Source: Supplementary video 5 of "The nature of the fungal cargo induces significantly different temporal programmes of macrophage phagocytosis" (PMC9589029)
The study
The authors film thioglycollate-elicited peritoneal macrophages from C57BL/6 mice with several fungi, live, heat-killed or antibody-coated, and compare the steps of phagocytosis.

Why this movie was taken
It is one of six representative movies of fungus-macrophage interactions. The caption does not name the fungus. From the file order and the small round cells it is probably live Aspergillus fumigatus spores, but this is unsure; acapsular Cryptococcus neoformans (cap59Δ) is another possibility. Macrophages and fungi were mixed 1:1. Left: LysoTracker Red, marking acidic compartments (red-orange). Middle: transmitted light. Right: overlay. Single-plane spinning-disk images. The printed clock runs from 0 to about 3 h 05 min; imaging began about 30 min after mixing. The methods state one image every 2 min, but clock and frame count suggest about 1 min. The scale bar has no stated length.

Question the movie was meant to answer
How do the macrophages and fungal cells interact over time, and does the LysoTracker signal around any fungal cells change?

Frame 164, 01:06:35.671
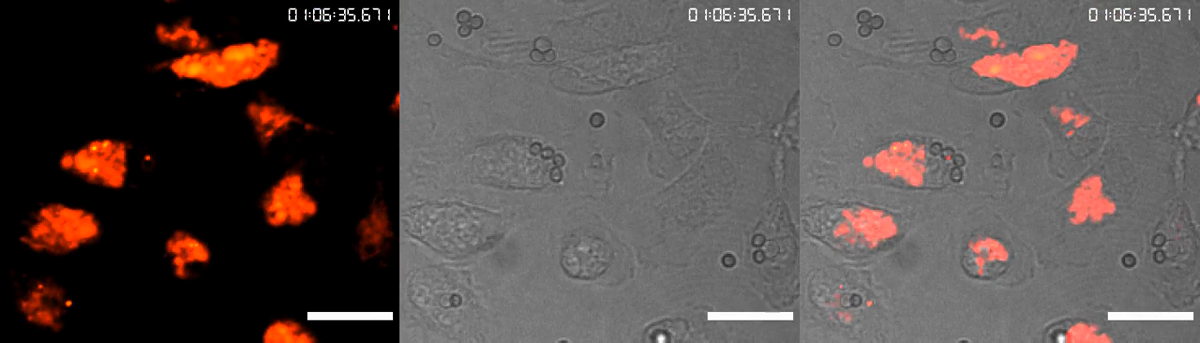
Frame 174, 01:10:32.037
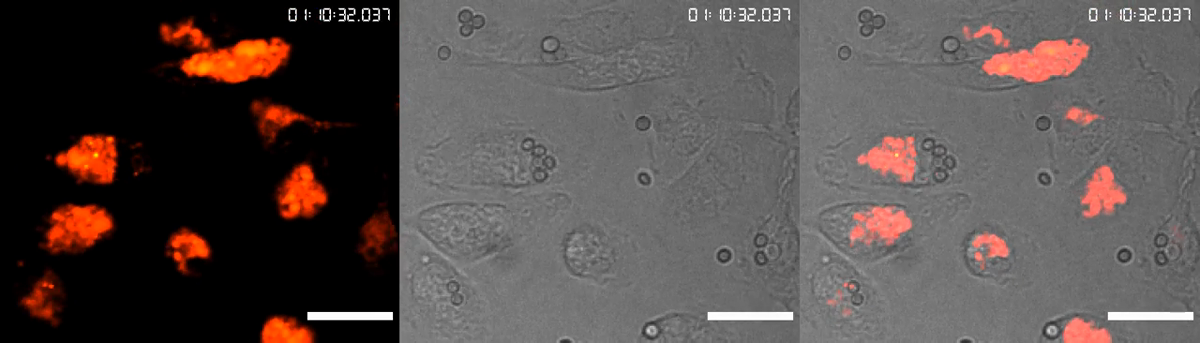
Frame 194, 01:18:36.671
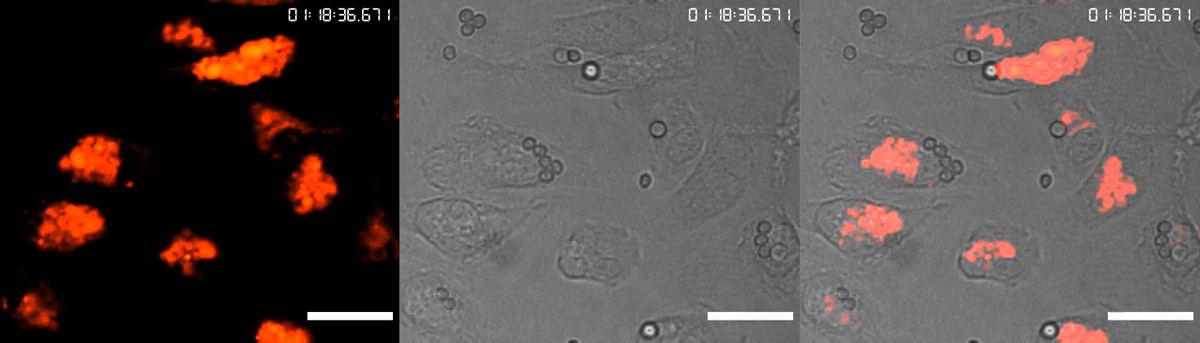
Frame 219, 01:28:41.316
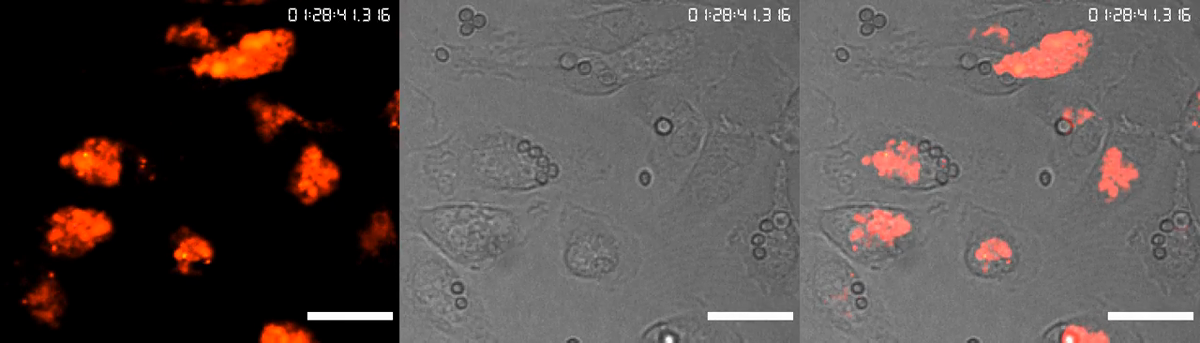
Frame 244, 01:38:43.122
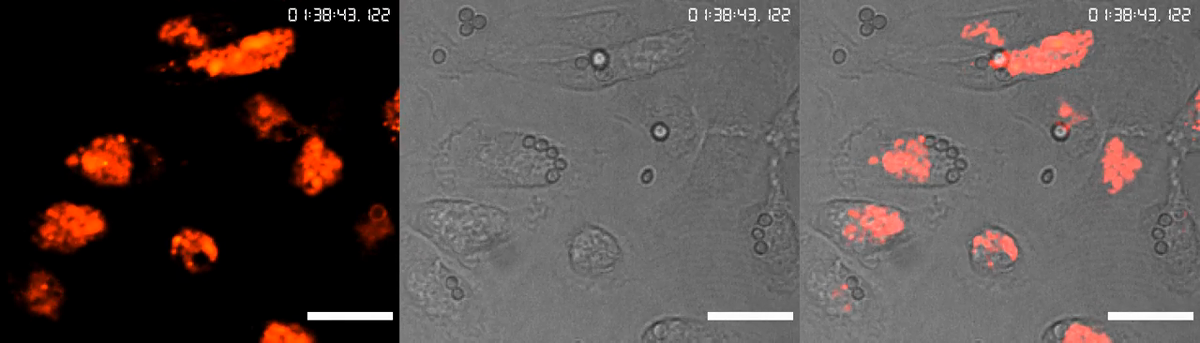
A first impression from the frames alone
One acidic fungal compartment persists about two hours without spreading to its neighbours. A closed LysoTracker ring appears six to eight minutes after the fungal trio meets the cell. With brief obscured spells it stays on one fungus to the end, while the touching companions never show a closed ring. The ring is about as bright as, or brighter than, this cell's own weak lysosomal label. Fungi in one cell may therefore be sealed and acidified individually, so phagosome-level or spore-level differences could matter more than cell-level ones. Depth differences remain a strong alternative, because the ringed fungus is also the palest.

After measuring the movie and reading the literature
One spore shows a lasting acid ring
In one macrophage, one of four fungal spores keeps an acid-marking ring for about two hours, but this single-plane film cannot tell whether its neighbours' compartments are less acidic or simply lie at another depth.

The decisive tests, a Z-stack, an outside-only stain and a pH probe, cannot be run on this single-plane movie. Whether neighbouring spores really differ in acidity is therefore untested.

The ring itself is real, in one spore of four, one macrophage and one movie. Three spores reach the cell around frames 131-136; a partial ring is present at 147 and a closed one at 152. By sector coverage it is closed in 48 of 64 images, against 0 of 280 random places in the same cell. It begins dimmer than the cell's median label and later is 1.1-2.1 times that median, though at or below the label's 90th percentile in all sampled frames but one. A fourth spore arrives only at about 186, so the row was not one uptake event.

The claim that companions never show a closed ring does not hold strictly. The top companion passes in 3 of 56 images, the middle in none, the lowest in one. One of the top companion's three falls just below threshold after recentring (0.88). These are rare exceptions, and by the stricter score companions look like controls.

Depth is the leading rival (about 55%). The ringed spore is the faintest in transmitted light, and the top companion's halos come in its pale images (rho -0.69). The latecomer changes from dark and small to pale and large, then dark, within minutes. Background is clipped to zero, hiding faint halos. Against this, the link is weak in the other two companions (rho -0.23, -0.19); a nearly as pale image of the top companion (379) lacks a halo; the ringed spore's own correlation is positive; and the top companion's halo is weaker than the ringed spore's median even when pale. It may also be cell label around an excluded spore. A true difference therefore keeps about 35%, and swelling may contribute, since two free trio members already differed in apparent radius.

The other five movies apparently show other fungi and do not test the claim.

The source paper scores phagosomes singly and reports slow, variable, weak acidification for A. fumigatus (median 58 min from enclosure); Fig. 7B marks three very dim spores in one cell as positive. The nearest other paper found 10-15% of A. fumigatus conidia acidified at 3 h, so a positive minority is expected. What is left is one live within-cell example that this movie cannot interpret.

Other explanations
1. True phagosome-to-phagosome difference, about 35%. For: the ring persists; the companion halo is weaker even when pale; the focus link fails in 2 of 3 companions; per-phagosome times for A. fumigatus vary widely (median 58 min, IQR 29.5-99.5); another lab found 10-15% of A. fumigatus conidia acidified at 3 h. Against: depth unmatched, faint labels clipped.

2. Ringed spore swollen or otherwise different, about 15% as a contributing cause. For: apparent radius 7.0 v 5.5-6.0 px; two free members of the trio already differed, 6.5 v 5.0 px. Against: apparent radius also changes with height in the latecomer, and which member became the ringed spore was not tracked through 126-136.

3. Companions outside the cell, about 5%. For: no outside-only stain. Against: they move with the cell and lie within its outline.

4. Ring is noise or compression, under 1%: 0 of 280 controls pass.

Percentages overlap where causes can coexist.

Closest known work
Nearest: PMC3272006 (opened). LysoTracker in MH-S macrophages; 10-15% of A. fumigatus conidia in acidified phagolysosomes at 3 h and 25-30% at 8 h. Same: a minority of conidia positive. Differs: pre-swollen conidia, fixed time points, population fractions. Left as new: only the live two-hour record of one positive spore beside three mostly ringless ones in one cell (n=1), with depth unmatched.
PMC9589029 (source, opened): per-phagosome halo times, slow, variable and weak; no within-cell comparison in what I read.
PMC3548413 (review, opened): DHN-melanin reduces phagolysosomal acidification; pksP mutants fail to do so.
PMC8229978 (opened): live confocal scoring of single A. fumigatus spores in acidified compartments of epithelial cells, with spores resident over 18 h.
Returned by search, not opened: PMC9538179, PMC4006850, PMC4821987.

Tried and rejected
An automatic ring tracker drifted off the pale spore and was replaced by hand anchors plus template refinement. Noise was rejected by in-cell controls. Size as proof of swelling was rejected because the latecomer's apparent radius changes with its look. The row-of-five macrophage has patchy weak halos and the crop cut off spores, so it was not scored. The darkness measure does not order depth on both sides of focus: the ringed spore's own correlation is positive (+0.42 to +0.52), so darkness is an imperfect focus gauge.

